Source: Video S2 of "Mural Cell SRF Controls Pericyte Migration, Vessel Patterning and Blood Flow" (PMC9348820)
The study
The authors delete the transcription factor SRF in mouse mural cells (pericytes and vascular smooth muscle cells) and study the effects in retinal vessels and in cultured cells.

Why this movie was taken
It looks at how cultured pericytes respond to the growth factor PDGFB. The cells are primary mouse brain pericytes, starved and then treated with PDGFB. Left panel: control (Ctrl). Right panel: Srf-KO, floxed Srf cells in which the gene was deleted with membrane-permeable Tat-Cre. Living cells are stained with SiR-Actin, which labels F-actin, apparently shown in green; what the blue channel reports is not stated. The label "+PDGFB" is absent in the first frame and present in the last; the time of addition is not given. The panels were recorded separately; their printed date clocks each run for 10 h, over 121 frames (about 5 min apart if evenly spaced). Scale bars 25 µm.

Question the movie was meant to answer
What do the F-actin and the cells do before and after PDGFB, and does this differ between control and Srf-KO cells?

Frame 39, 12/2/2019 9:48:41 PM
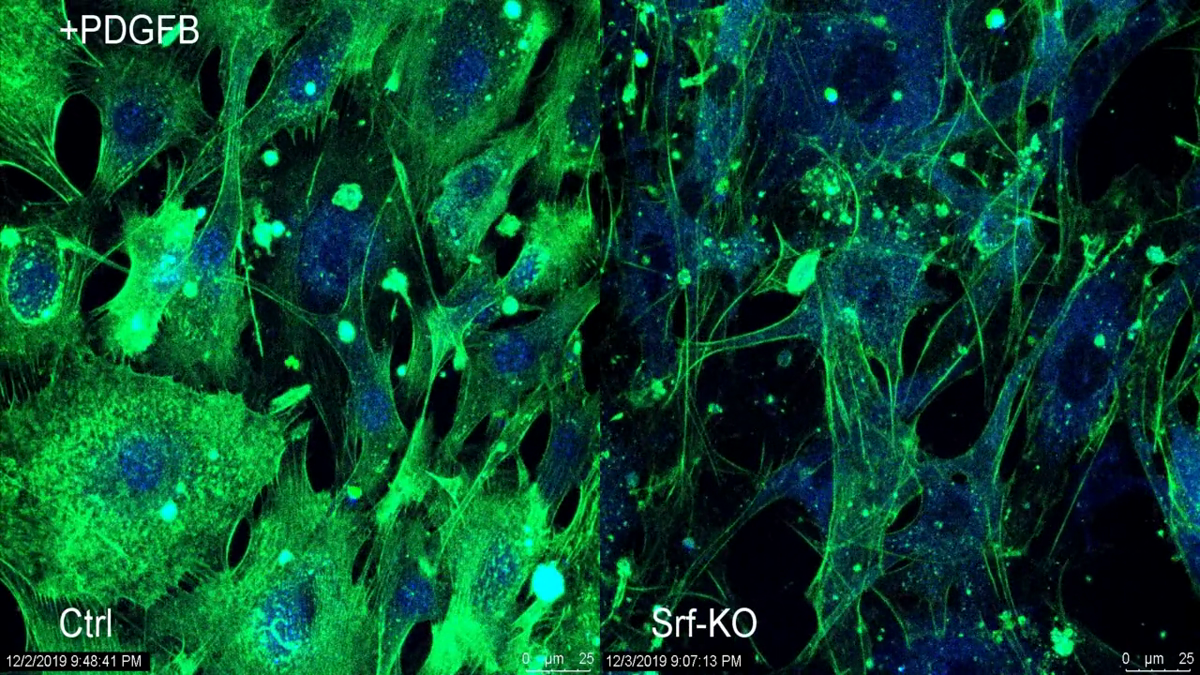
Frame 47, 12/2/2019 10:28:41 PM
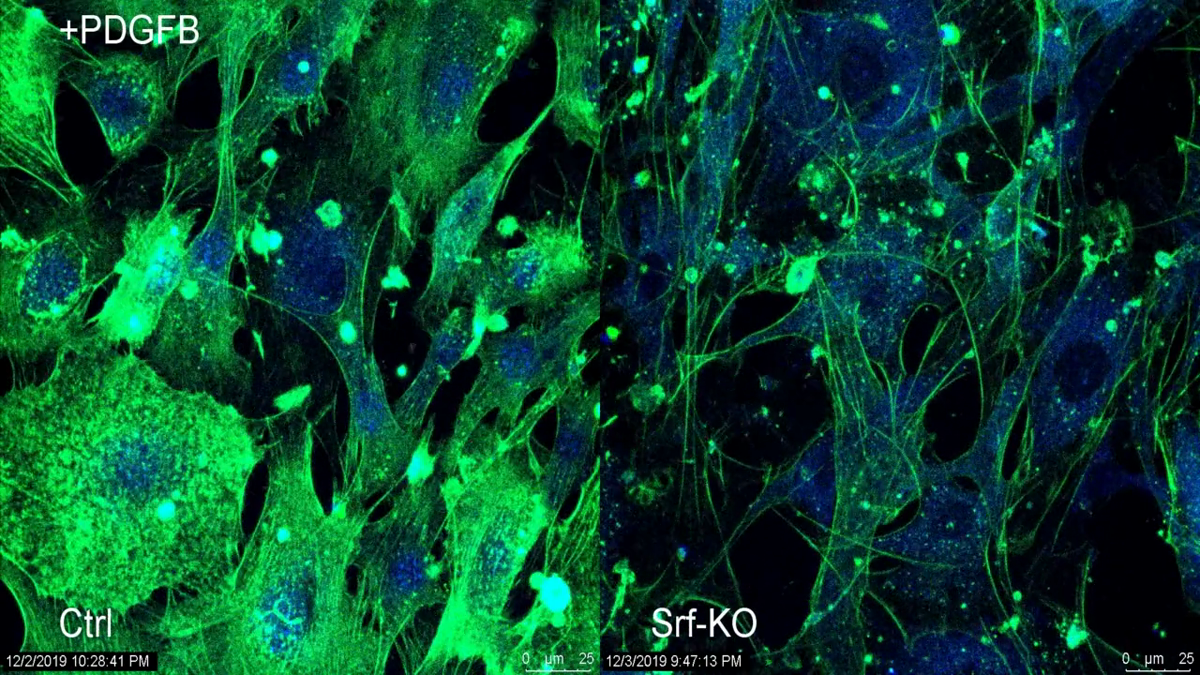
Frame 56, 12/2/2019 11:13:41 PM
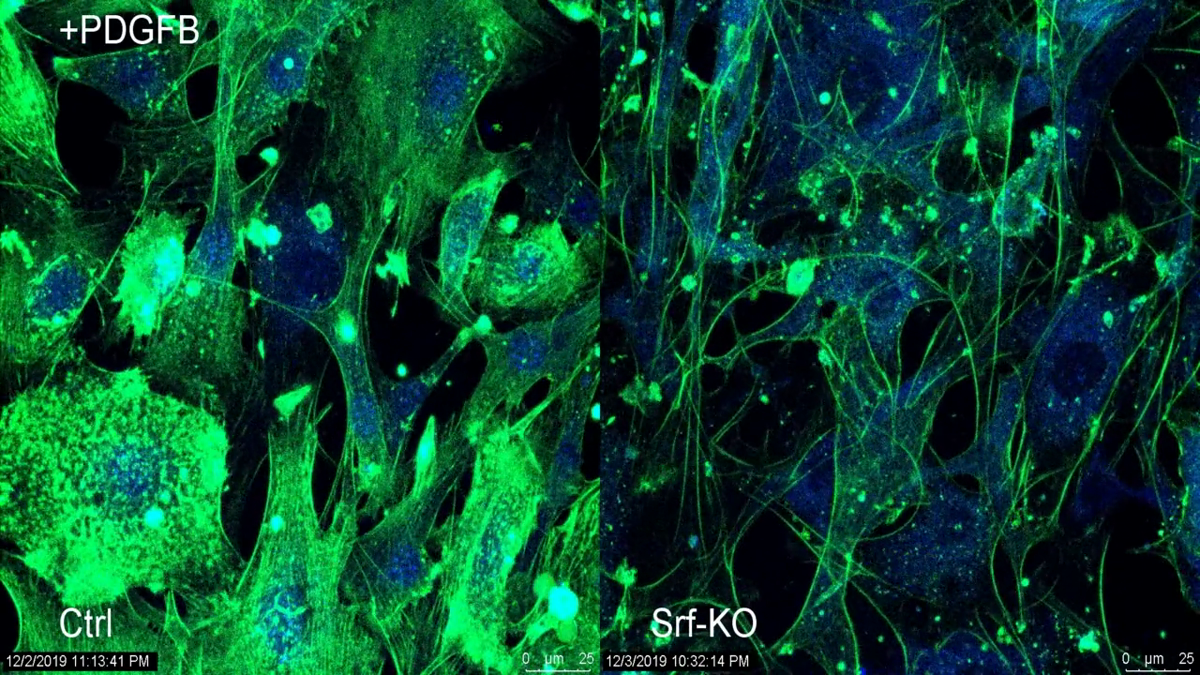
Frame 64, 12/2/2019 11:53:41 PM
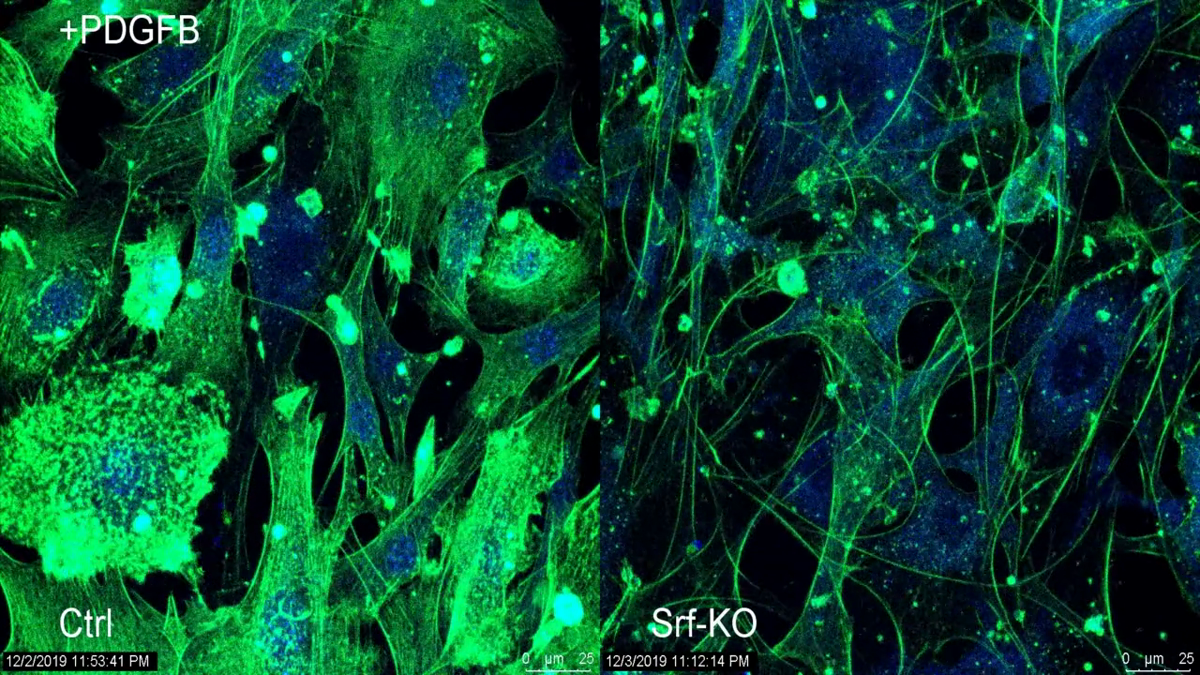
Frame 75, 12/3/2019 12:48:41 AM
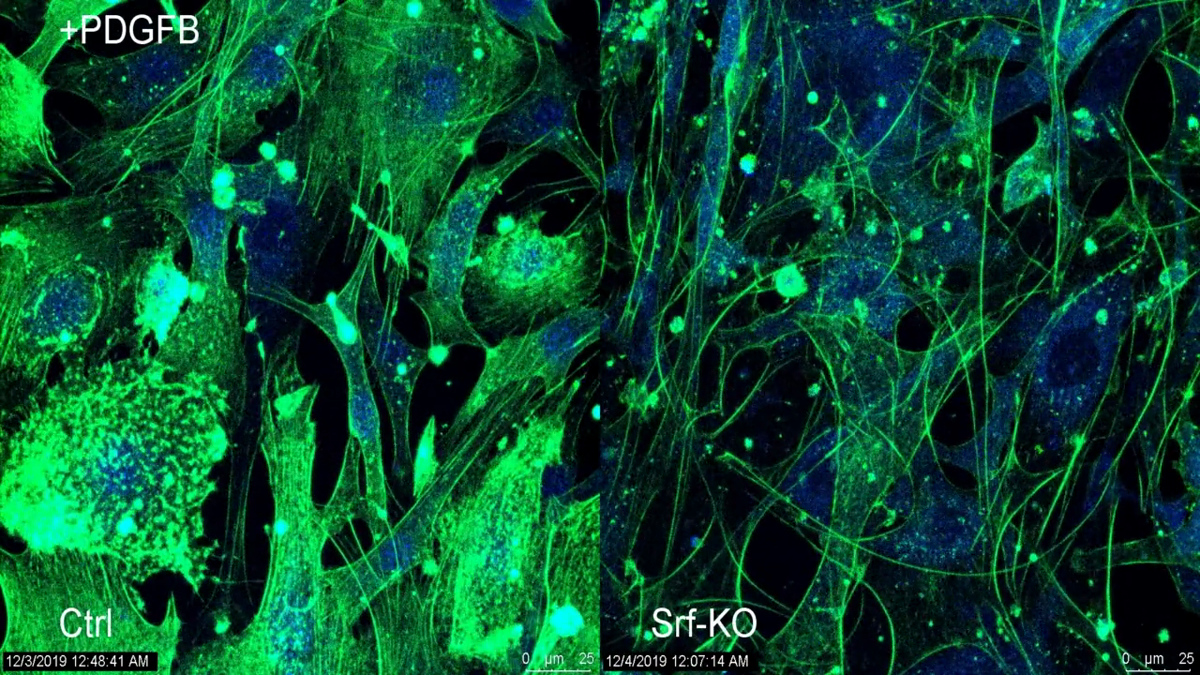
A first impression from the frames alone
F-actin coarsens into puncta and then gathers centrally, in at least three control cells rather than two. Seen: the large cell goes from fine-grained actin to dots (around frame 39), then worm-like aggregates with a dense mass at one corner from about frame 62. The lower-right cell becomes patchy around frames 97-101 and packs into a peaked central mass by frames 110-115. The upper-right cell, not grouped with these in the notes, has a bright perinuclear ring and radial fibres at frames 62-79. By frames 93-121 it has a granular centre and a thin margin dotted with discrete puncta. Inference: the three cells may be at different stages of one sequence, in which fibres lose order, form foci and contract inward. Smooth-muscle-type cells are known to form podosomes, but contracting actomyosin foci, toxicity or accumulation of the jasplakinolide-derived SiR-Actin probe are equally open. The staggered timing argues against a single immediate PDGFB response. I see no comparable sequence in the Srf-KO field, though one field cannot establish a difference.

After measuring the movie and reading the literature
Actin clumps in four control cells; cause untested
In four control pericytes of one filmed field the actin skeleton becomes dotted or clumped over several hours, and in part of one of them the dots finally stop changing; the dye used is known to cause such clumping in other cells, but neither the dye nor the growth factor was tested as the cause here.

What could not be tested comes first: the movie has no dye-free, unstimulated or marker-stained condition, and one field per genotype. It can show what actin does, not why.

Four control cells become granular or clumped over hours. The large left cell starts with fine-grained actin, becomes dotted around frames 39-47, and by 57-62 has worm-like aggregates and a dense corner mass while its edge retracts. The lower-right cell is granular by 57-65, earlier than reported, and packs centrally by 110-121. The upper-right cell goes from a bright ring to a granular centre with a dotted margin. A fourth, at left, is granular at the end. Measurement supports less than the eye: texture contrast rises in 1 of 4, by about 60% at frame 93, and falls back almost to its start by frame 121; it is flat in one and falls in two. Dot density, spacing and width do not distinguish these cells from neighbours or Srf-KO cells.

Turnover is the useful new measurement. In the lower interior of the large cell the one-hour texture match is 0.14-0.19 through frame 71, then 0.57, 0.78 and 0.84 from frames 86, 96 and 106. Its upper patch ends at 0.20. Nine patches elsewhere stay at 0.17-0.49 in that period; the highest value outside this patch at any time is 0.62. So 1 of 4 cells, and only part of it, nearly stops remodelling. The cells share an appearance; a common sequence is not demonstrated, and 3 of 4 speak against a shared end state.

Near-static, merging clumps are unlike transient podosomes and resemble stabilised actin. SiR-actin condenses F-actin into aggregates in HeLa cells within six hours, with more stress under verapamil. The source laboratory used 750 nM plus verapamil in its wound assay; the dose here was not retrieved. I put probe-assisted aggregation at about 45%, held down by the turnover in the other cells and by Srf-KO cells that share the dye without clumping, although they hold less F-actin. Podosomes and contractile foci are about 20% each, and dying cells about 10%.

The paper prints these cells in Fig. S2K at 2 and 6 h, but its arrowhead marks another cell and its words are only 'accumulation of F-actin'. They are shown, not discussed. Nearest known work is the SiR-actin aggregation report; what remains is a possible case in pericytes. An independent actin label would settle whether the dye matters.

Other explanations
1. Podosomes or rosettes after PDGFB, about 20%. For: dots, small rings at frame 77, C3 belt and dotted margin, turnover in 3 of 4 cells; growth-factor-induced podosomes are cited for vascular smooth muscle. Against: C1's late dots are static for an hour while podosomes are called transient; worm-like merging shapes; hours of delay. Width (about 2 µm against 0.4-1 µm quoted) is weak evidence, because fibrous and KO patches give 1.4-2.6 µm by the same measure. Needed and not possible here: markers, matrix degradation, fast imaging.
2. Contracting actomyosin foci driven by PDGFB and SRF without a dye effect, about 20%. For: packing and retraction, Actb and Acta2 induction in wild type but not KO. Against: a few cells only, and stasis in C1. Needed: myosin label, unstimulated control.
3. Dying or injured cells, about 10%. For: retraction, immobile actin in C1. Against: C1 stays attached with its nuclear-area signal to frame 121. Needed: viability dye.
4. Debris, focus or display artefact, or something else, about 5%. Against: dots form inside the cell outline, neighbours stay sharp, saturation mainly in dense masses.

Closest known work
Nearest: PMC12684325 (opened, passages around keywords): SiR-actin, not SiR-XActin, condenses F-actin into bright aggregates, worse with verapamil. Same: dye, hours timescale, clumped actin. Differs: HeLa and other lines, no PDGFB or SRF. Left as new: only that a similar appearance occurs in 4 SiR-Actin-stained control pericytes, with loss of turnover in part of one; that it is the same process is untested.
PMC4364673 (opened by keyword): podosomes in rat aortic smooth muscle; cites growth-factor induction (Quintavalle 2010, not found in search, not opened). Same: F-actin dots in a mural-type cell. Differs: physical cues.
PMC4172730 (abstract only): PDGF-induced circular dorsal ruffles in aortic smooth muscle; different structure.
PMC5765046 and PMC3423073 (abstracts only): podosome rosettes in Src-transformed fibroblasts; podosomes of 0.4-1 µm in microglia.

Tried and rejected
Contrast rise as a general signature: rejected, 1 of 4 cells rises, 1 is flat and 2 fall. Peak density, spacing and width do not separate clumped cells from fibrous neighbours or KO. Orientation coherence inconsistent; 'fibres lose order' is not shown by it in C1 (0.29 at f1 and f121). A first persistence test included the bright edge and blobs and was repeated with masks and separate patches. Common sequence ending in arrest: 1 of 4 cells only. An unbiased whole-field persistence map failed with an indexing error and was not rerun, so selectivity rests on 11 hand-placed patches. Frame difference rises in both panels at frames 29-34, without matching shift in KO, so KO is not wholly without change then; not pursued.

